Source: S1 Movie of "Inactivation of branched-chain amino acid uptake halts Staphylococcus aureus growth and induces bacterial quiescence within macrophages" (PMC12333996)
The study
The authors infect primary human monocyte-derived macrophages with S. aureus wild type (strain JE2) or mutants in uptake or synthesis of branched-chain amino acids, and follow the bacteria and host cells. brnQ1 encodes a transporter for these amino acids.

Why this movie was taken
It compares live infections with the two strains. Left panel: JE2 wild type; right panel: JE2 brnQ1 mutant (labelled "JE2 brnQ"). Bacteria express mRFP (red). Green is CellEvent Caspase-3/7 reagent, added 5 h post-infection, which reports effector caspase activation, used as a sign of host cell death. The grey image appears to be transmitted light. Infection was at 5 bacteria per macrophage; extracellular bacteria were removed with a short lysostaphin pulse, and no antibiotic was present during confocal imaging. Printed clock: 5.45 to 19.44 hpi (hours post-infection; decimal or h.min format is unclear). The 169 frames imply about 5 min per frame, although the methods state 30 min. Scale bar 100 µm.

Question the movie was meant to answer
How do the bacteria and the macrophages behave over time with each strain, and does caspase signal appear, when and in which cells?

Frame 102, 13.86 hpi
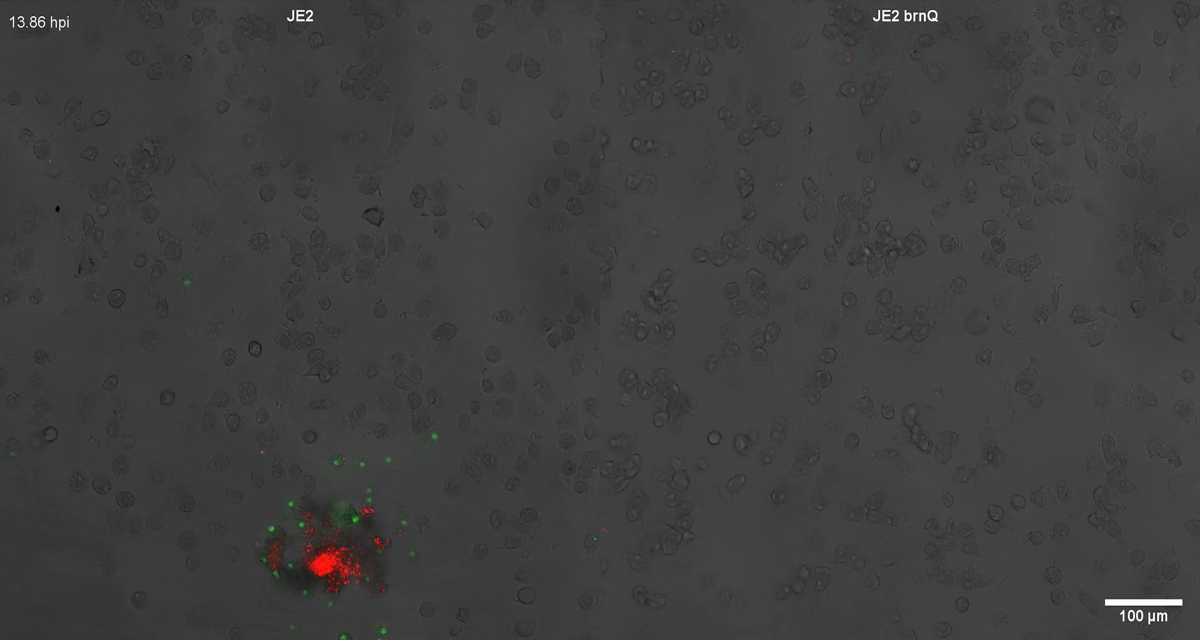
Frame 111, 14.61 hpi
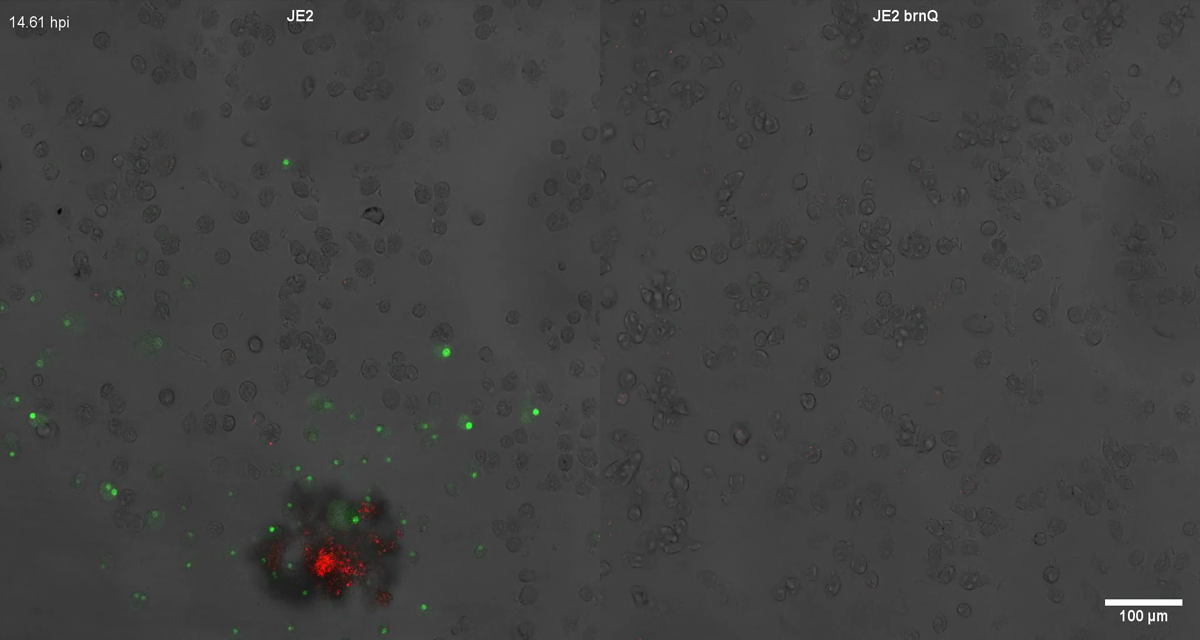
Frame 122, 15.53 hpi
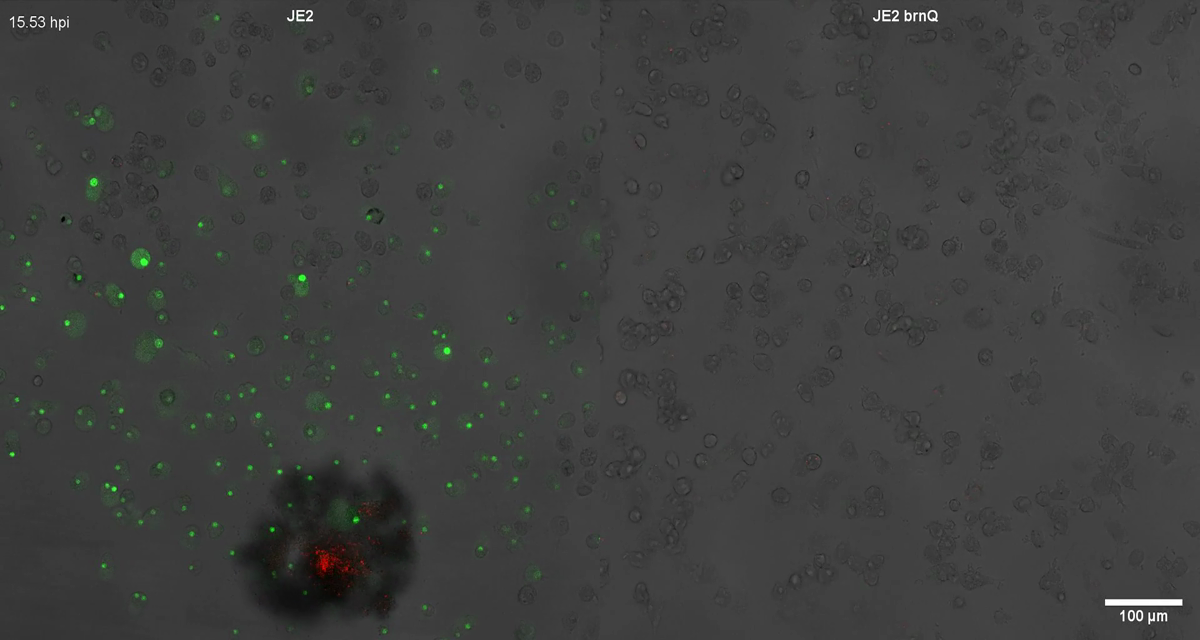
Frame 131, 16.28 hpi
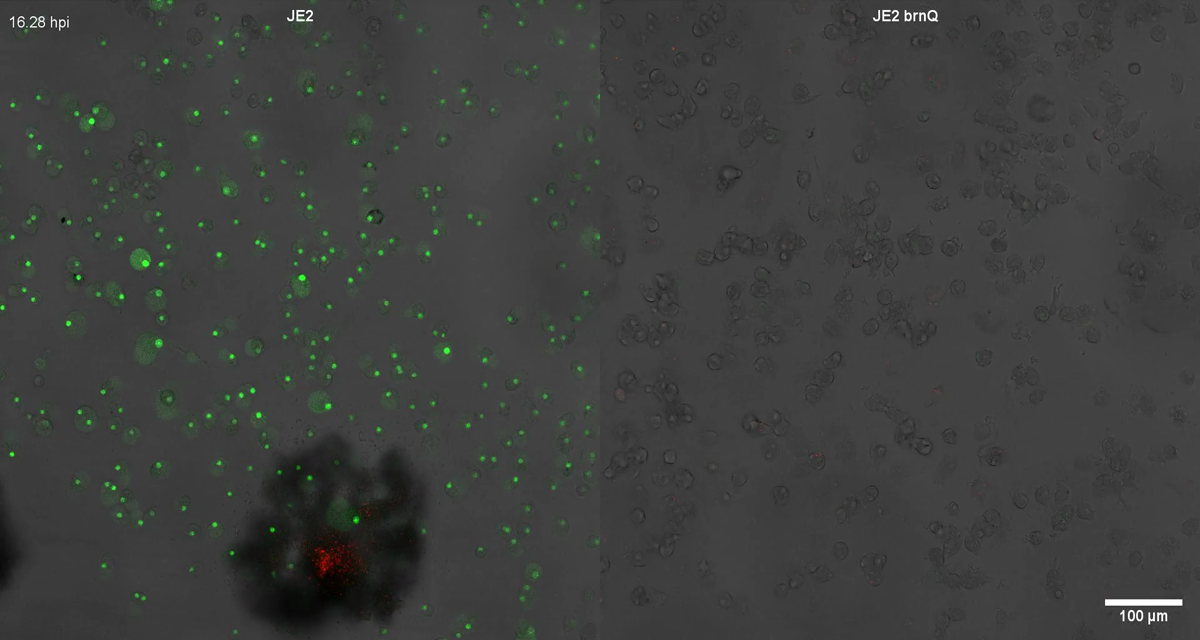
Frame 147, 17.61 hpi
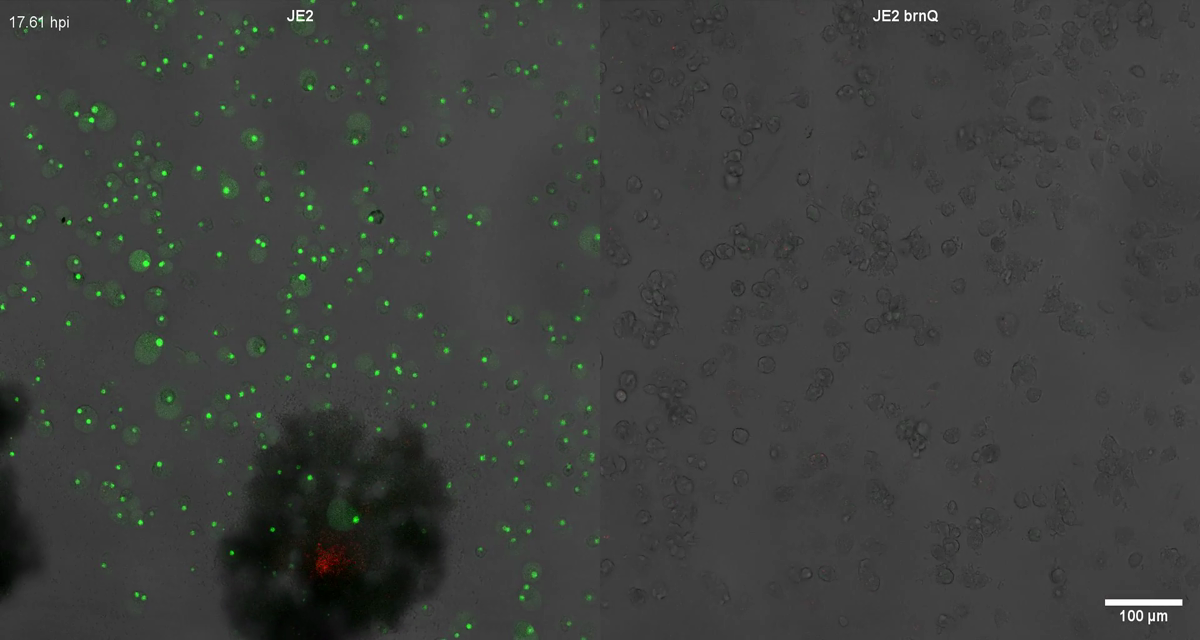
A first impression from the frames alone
Bystander death lags for hours, then sweeps the field much faster than bacteria spread. Caspase-positive cells stay near two dozen until about 14.2 hpi, then reach roughly fifty at 14.61, well over 150 at 15.53 and 250-300 at 16.28. The half-positive distance moves about 250 µm in 55 minutes while the dense growth widens only about 40 µm. Most dying cells show no visible mRFP. A soluble protein can diffuse hundreds of µm in an hour, so the lag followed by near-synchrony suggests a threshold: accumulated toxin, or a density-dependent switch such as agr. Nutrient loss, acid or host relay signals could give a similar shape. The background does not predict this kinetic pattern.

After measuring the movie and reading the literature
Macrophages stop moving before the death signal sweeps
Around growing wild-type Staphylococcus in one filmed field, a death signal sweeps through distant macrophages about eight times faster than the bacteria spread, but movement in that field had already dropped, typically more than an hour earlier, so part of the apparent lag is the delay of the death reporter; the cause was not tested.

What cannot be said comes first. This is one wild-type field and one mutant field, with no toxin or agr mutant, conditioned medium or flow, and no second movie with macrophages and caspase dye. Cause is untested.

What is seen is clear. S. aureus leaves one macrophage and grows outside; a few nearby cells turn caspase-positive, then the field does. Green cells number 24 at 14.20 hpi, 46 at 14.61, 162 at 15.53 and 280 at 16.28, with none in the mutant panel. Half-positive distance moves about 300 um in 55 minutes while the growth's radius widens about 38 um in an hour. The first reader's numbers hold, but two phrases do not: the count was climbing beforehand, from 3 to 24, and the sweep is not simply outward from one focus, since cells to the left turn first and a second growth lies there.

The added measurement is movement in transmitted light. By 13.7-14.2 hpi it has dropped below 70% of its earlier value in 20 of 33 wild-type tiles and 1 of 30 mutant tiles; by 14.8-15.3, in 30 of 33 and 1 of 30. Fitted loss of movement comes before caspase onset in 30 of 30 tiles, by a median 1.7 h. For single cells the evidence is weaker: 136 of 225 were still for at least half an hour before onset, against 26 of 225 at an early control time, and 59 showed no stillness. I first thought movement stopped everywhere at once (rho 0.07 with distance). Tile times prove too noisy for that (split-half 0.13), and cells that turn green later also stop later. That claim is withdrawn.

So part of the lag is delay between injury and caspase signal. A soluble influence of expanding bacteria fits best, probably toxin, but acid or nutrient loss remains possible. Positive cells rose 47-fold as optical density rose 31-fold, steeper late; a threshold is allowed, an agr switch is not required. Diffusion fits gave no usable speed. Neighbour relay lacks consistent support, with one unexplained distance bin. Lack of visible mRFP does not prove victims uninfected.

The paper states bystander caspase activation in words and a small crop series, without kinetics. The nearest opened earlier work shows that agr, sae and PSM mutants fail to poison human macrophages from outside. What remains new is modest: timing in space, and movement loss first, in one field.

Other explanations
Overlapping probabilities. 
1) agr-type density switch controls the timing: compatible with moderate late acceleration; steady early rise and similar fold-growth of cells and biomass mean it is not needed; no reporter or mutant. ~0.2. 
2) Acid, nutrient or oxygen loss: would also stop movement widely; mRFP of the main growth falls 279,055 to 57,194 between 13.44 and 16.44 while density rises, as low oxygen, light blocking or plasmid loss might do. Not excluded, ~0.2. 
3) Host-cell relay: residual onset correlation 0.59 below 20 um (60 pairs, may include double peaks in one cell), 0.13, 0.06, then an isolated 0.26 at 45-60 um (null sd 0.057, counts for it), then 0.04, 0.02. No consistent neighbour effect; ~0.1. 
4) Victims already infected: visible mRFP just before onset in about 3 of 277 (1.1%; 0.6% at random sites). A few faintly red cells are seen, the display is cut and compressed, and dense growth itself is mostly mRFP-dark, so this does not show they are uninfected. As cause of the spatial order ~0.1. 
5) Dye cleaved outside cells labels leaky nuclei: growth turns greenish only after ~16.9 hpi, later than the sweep; contribution ~0.1. Movement loss preceding green keeps open that green follows a lytic death. 
6) Focus or drift: texture variance is kept at movement loss and mutant panel unchanged (28); 1 of 30 mutant tiles crosses the same cut (38). Panels may be separate wells, so a WT-well stage fault is unlikely, not impossible. ~0.05.

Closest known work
Nearest opened: PMC6050959 (Flannagan 2018; passages). Same: USA300 poisons primary human macrophages from outside, agr, psm-alpha and sae mutants do not (PI at 3 h), and bacteria escaping macrophages grow extracellularly by 18 h. Different: extracellular challenge endpoint, no spatial sweep, caspase or movement timing. 
PMC12333996 (source, opened in passages): same movie, bystander caspase in words. 
PMC2169301 (opened): human macrophages lysed after days, agr and alpha-toxin needed for survival/escape, reports no apoptosis; no spatial kinetics. 
PMC10053445 (opened): purified PVL and LukAB on macrophages, death scored hourly by DRAQ7; no bacterial focus, spatial order or motility in passages read. 
PMC6299164 (opened): replication assay, no bystander kinetics in passages read. 
Not opened: PMC12052211 and PMC3366923 (openings only); Flannagan 2016, cited there, not read. 
Left as new: in one field, spatial timing of caspase onset and the earlier loss of movement. Ten or fewer keyword searches of an open subset cannot show absence from print.

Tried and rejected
WITHDRAWN from my first draft: 'movement loss unrelated to distance'. Rho 0.07 came from noisy tile fits; split halves agree poorly (rho 0.13, median difference 0.78 h) and slopes of arrest and caspase are not separable at 95%. 
Strict synchrony of caspase: worse than linear distance by ~127 AIC. Single radial source at main focus: beaten by two-source and free-source fits; linear, d-squared and log shapes separated by only 2-13 AIC for cells after 14 hpi. Exponential-source model: no identifiable diffusion speed. Neighbour relay: no consistent excess, one unexplained bin at 45-60 um. Free green dye in colony as cause: too late. Panel seam: is the panel border at x = 600. mRFP absence as proof of no infection: rejected.

